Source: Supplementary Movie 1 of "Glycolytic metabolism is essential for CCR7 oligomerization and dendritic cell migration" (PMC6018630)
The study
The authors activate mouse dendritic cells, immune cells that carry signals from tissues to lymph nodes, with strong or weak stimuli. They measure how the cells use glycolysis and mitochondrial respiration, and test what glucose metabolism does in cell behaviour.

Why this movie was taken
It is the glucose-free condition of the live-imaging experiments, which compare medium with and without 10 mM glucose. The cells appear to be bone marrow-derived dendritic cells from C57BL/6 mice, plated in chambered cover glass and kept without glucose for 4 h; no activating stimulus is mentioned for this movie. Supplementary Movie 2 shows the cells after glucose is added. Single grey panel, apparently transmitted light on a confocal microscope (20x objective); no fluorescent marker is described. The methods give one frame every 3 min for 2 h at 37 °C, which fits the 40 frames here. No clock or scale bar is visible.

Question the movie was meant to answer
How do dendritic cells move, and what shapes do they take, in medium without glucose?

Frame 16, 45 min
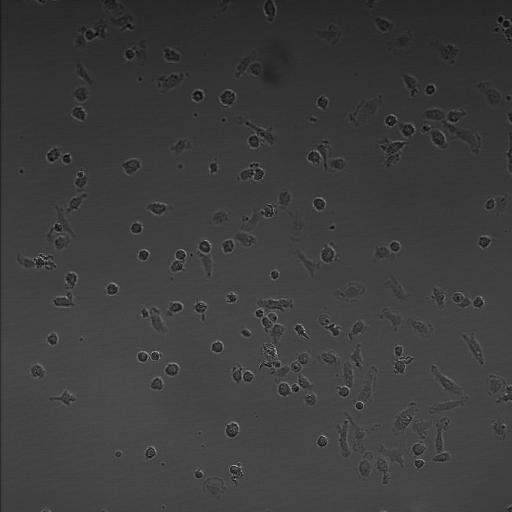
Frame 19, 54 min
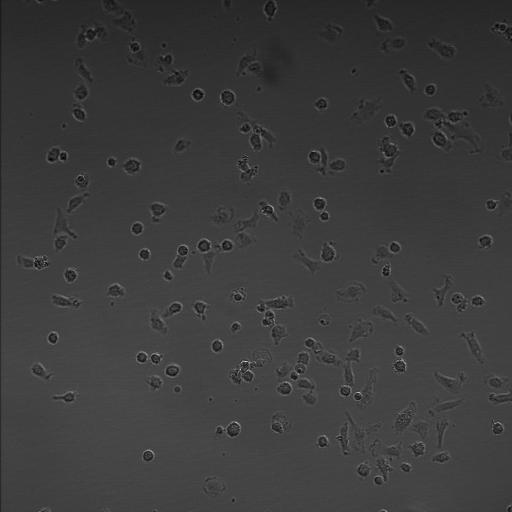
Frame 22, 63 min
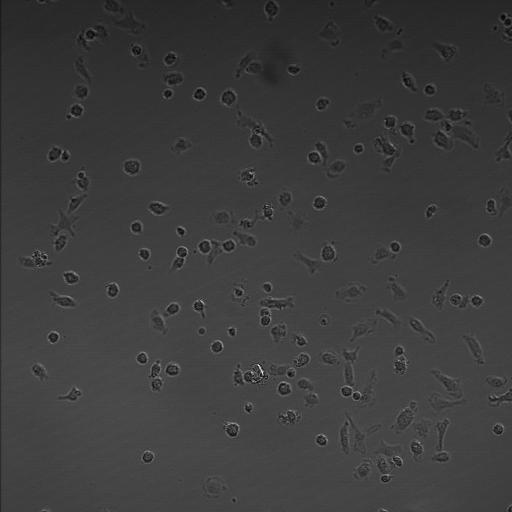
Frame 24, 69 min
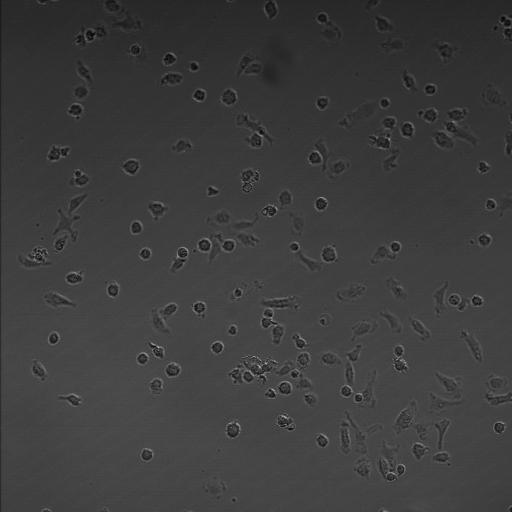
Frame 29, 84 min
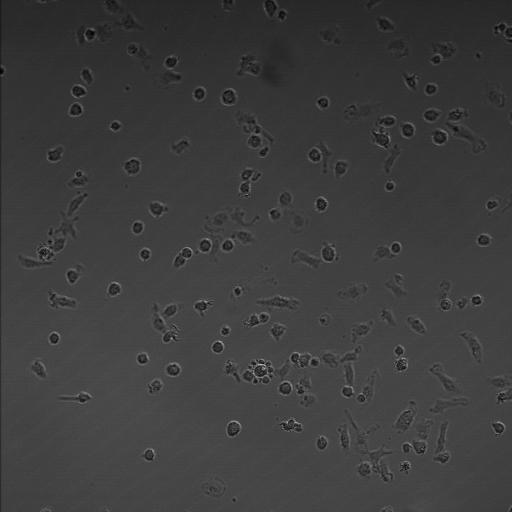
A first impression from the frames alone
A second, smaller cell probably dies here about 30 min before the central cell, leaving a small dark remnant and a faint trail of specks. Seen: this cell alternates between spindle, oval and three-cornered shapes until 39 min. It rounds at 42 min, becomes knobbly with small bodies around it by 48 to 60 min, and by 69 min is a small dark body. Faint specks extend away from it on one side at about 69 to 84 min. The dark body then stays in nearly the same place to the last frame. The notes followed its earlier shape changes as signs of vigour but did not report this end. Inference: it is probably apoptotic. It dies differently from the central cell: condensed core and very fine debris, rather than a large smooth core and big round fragments. Two deaths among actively remodelling cells would mean that protrusion does not report secure energy supply or survival. The speck trail could instead be retraction-fibre residue or drifting debris.

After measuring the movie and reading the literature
Small dendritic cell rounds up and falls apart
In glucose-free medium, one small, actively shape-changing cell in a dendritic cell culture rounds up, bubbles, shrinks to a motionless dark core and sheds tiny specks; it looks like ordinary programmed cell death, but no death marker was used to prove it.

What is untested comes first. The movie carries no death marker, no energy measurement in this cell and no glucose-throughout control, so death is inferred, its type is inferred more weakly, and glucose as the cause is not tested at all.

The event itself is real, in the one cell followed. For 39 min it shifts between spindle, oval and lobed shapes without net travel. Between 39 and 42 min it rounds up. Its edge becomes knobbly, small bodies surround a dark core, and from 57-60 min specks spread away. From about 75 min a compact dark body stays put to 117 min.

Measurements mostly agree. Eccentricity falls from 0.73 to 0.38 and the centroid step from 3.9 to 0.5 px per frame. The core darkens at rounding by 14.8 grey levels, a step seen in 0 of 25 comparison objects. The leading specks pass beyond the cell's earlier footprint. Three results limit the reading. Final shrinkage is only 13-21%, depending on threshold. Six of 186 empty regions show a texture rise as large as the one by this cell, so texture alone does not prove a trail. And 58 of 124 late objects are equally static, so immobility does not prove death.

The best reading is apoptosis-like death: rounding, blebbing, a smaller core and shed bodies, in that order. A floating cell replacing the spindle is unlikely at 42 min, because position and area are continuous and no displaced spindle is visible nearby. A floater landing at 48-51 min is not excluded.

The nearest known work is PMC4490561: apoptotic monocytes bleb and then extend beaded strings, including without serum. What is left as new is at most one possible example in a mouse dendritic cell culture, with the string unresolved. The 'footprint of death' (PMC12528690) fits less well, because that residue stays within the cell's outline.

Three disintegrations were noticed in this field: this cell, the central cell and a fragmented cell already present at the start of Movie 2. Only this one leaves a small core with fine moving specks. That is too few to define two kinds of death.

The source paper does not describe the event in the parts read: Fig. 5, Fig. 6, Supplementary Fig. 4, the movie descriptions and the motility text. Its argument that low motility is not lost viability rests on recovery after glucose, and one dying cell does not contradict it. The general claim that protrusion does not report survival or energy supply cannot be drawn from this. It is a clear but ordinary event of low interest.

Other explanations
1. Swap with a floating cell (about 8%). For: 3-min gaps, and small round bodies cross the field in single frames. Against: at frame 14 to 15 position shifts about 6 px and area goes from 232 to 220 px; in the 160 x 140 px window no displaced spindle is seen at frame 15. A floater landing at frame 17 to 18 (48-51 min), when the core becomes smooth, is the weakest point and is not excluded.
2. Living cell that retracts and goes quiet, leaving retraction fibres (about 9%). For: many cells here are round and static, shrinkage is modest, and the paper reports dendrite retraction without glucose. Against: specks travel beyond the footprint of frames 1-19, and small bodies surround the core at rounding.
3. Unrelated debris passing a quiet cell (about 2%). Against: specks appear first around the core on several sides.
4. Focus or compression artefact (under 1%). Against: 0 of 25 other objects darken in the same step.
5. Another death mode, within the death reading (about 10%). No swollen pale ghost is seen, but no dye was used.

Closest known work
Nearest: PMC4490561 (opened). Human THP-1 and primary CD14+ monocytes bleb and then extend beads-on-a-string protrusions that shear into bodies, also when dying spontaneously without serum; about 45% of blebbing THP-1 cells do so. Same: order, specks, residual core. Different: human monocytes, markers, 63x DIC. Left as new: only a possible example in a mouse bone marrow-derived culture, 1 cell, string not resolved.
PMC12528690 (opened): apoptotic adherent cells retract and leave a substrate-bound 'footprint of death' that does not extend beyond the original cell. Different: here the leading specks leave the footprint.
PMC6004525 (opened): DC2.4 dendritic line, 4 h oxygen-glucose deprivation; ATP falls under glucose deprivation and an HDAC inhibitor raises viability (MTT). Different: bulk assay, viability tested with hypoxia.
PMC7210108, PMC12817897 (abstracts only): beaded apoptopodia in influenza-infected monocytes and macrophages.

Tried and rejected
Immobility as a death test: rejected, 58 of 124 late objects in Movie 1 are equally static.
Automatic search for cells that go from active to static: it found the target (0.90 late, 0.43 early) but also 10 other objects, so it cannot count deaths. In Movie 2 only 1 of 109 objects was static, but image texture differs, so this is not used as evidence.
Speck texture as stand-alone proof: rejected, 6 of 186 empty wedges rise as much.
Absolute darkness as condensation: rejected because round cells darken slowly; only the step at 42 min is used.
Following the body into Movie 2: it is absent in frames 1, 2, 4 and 8 and the time gap is unknown.
A small static body at (227,331) was first taken as the target; it was small from the start and shows no speck trail.

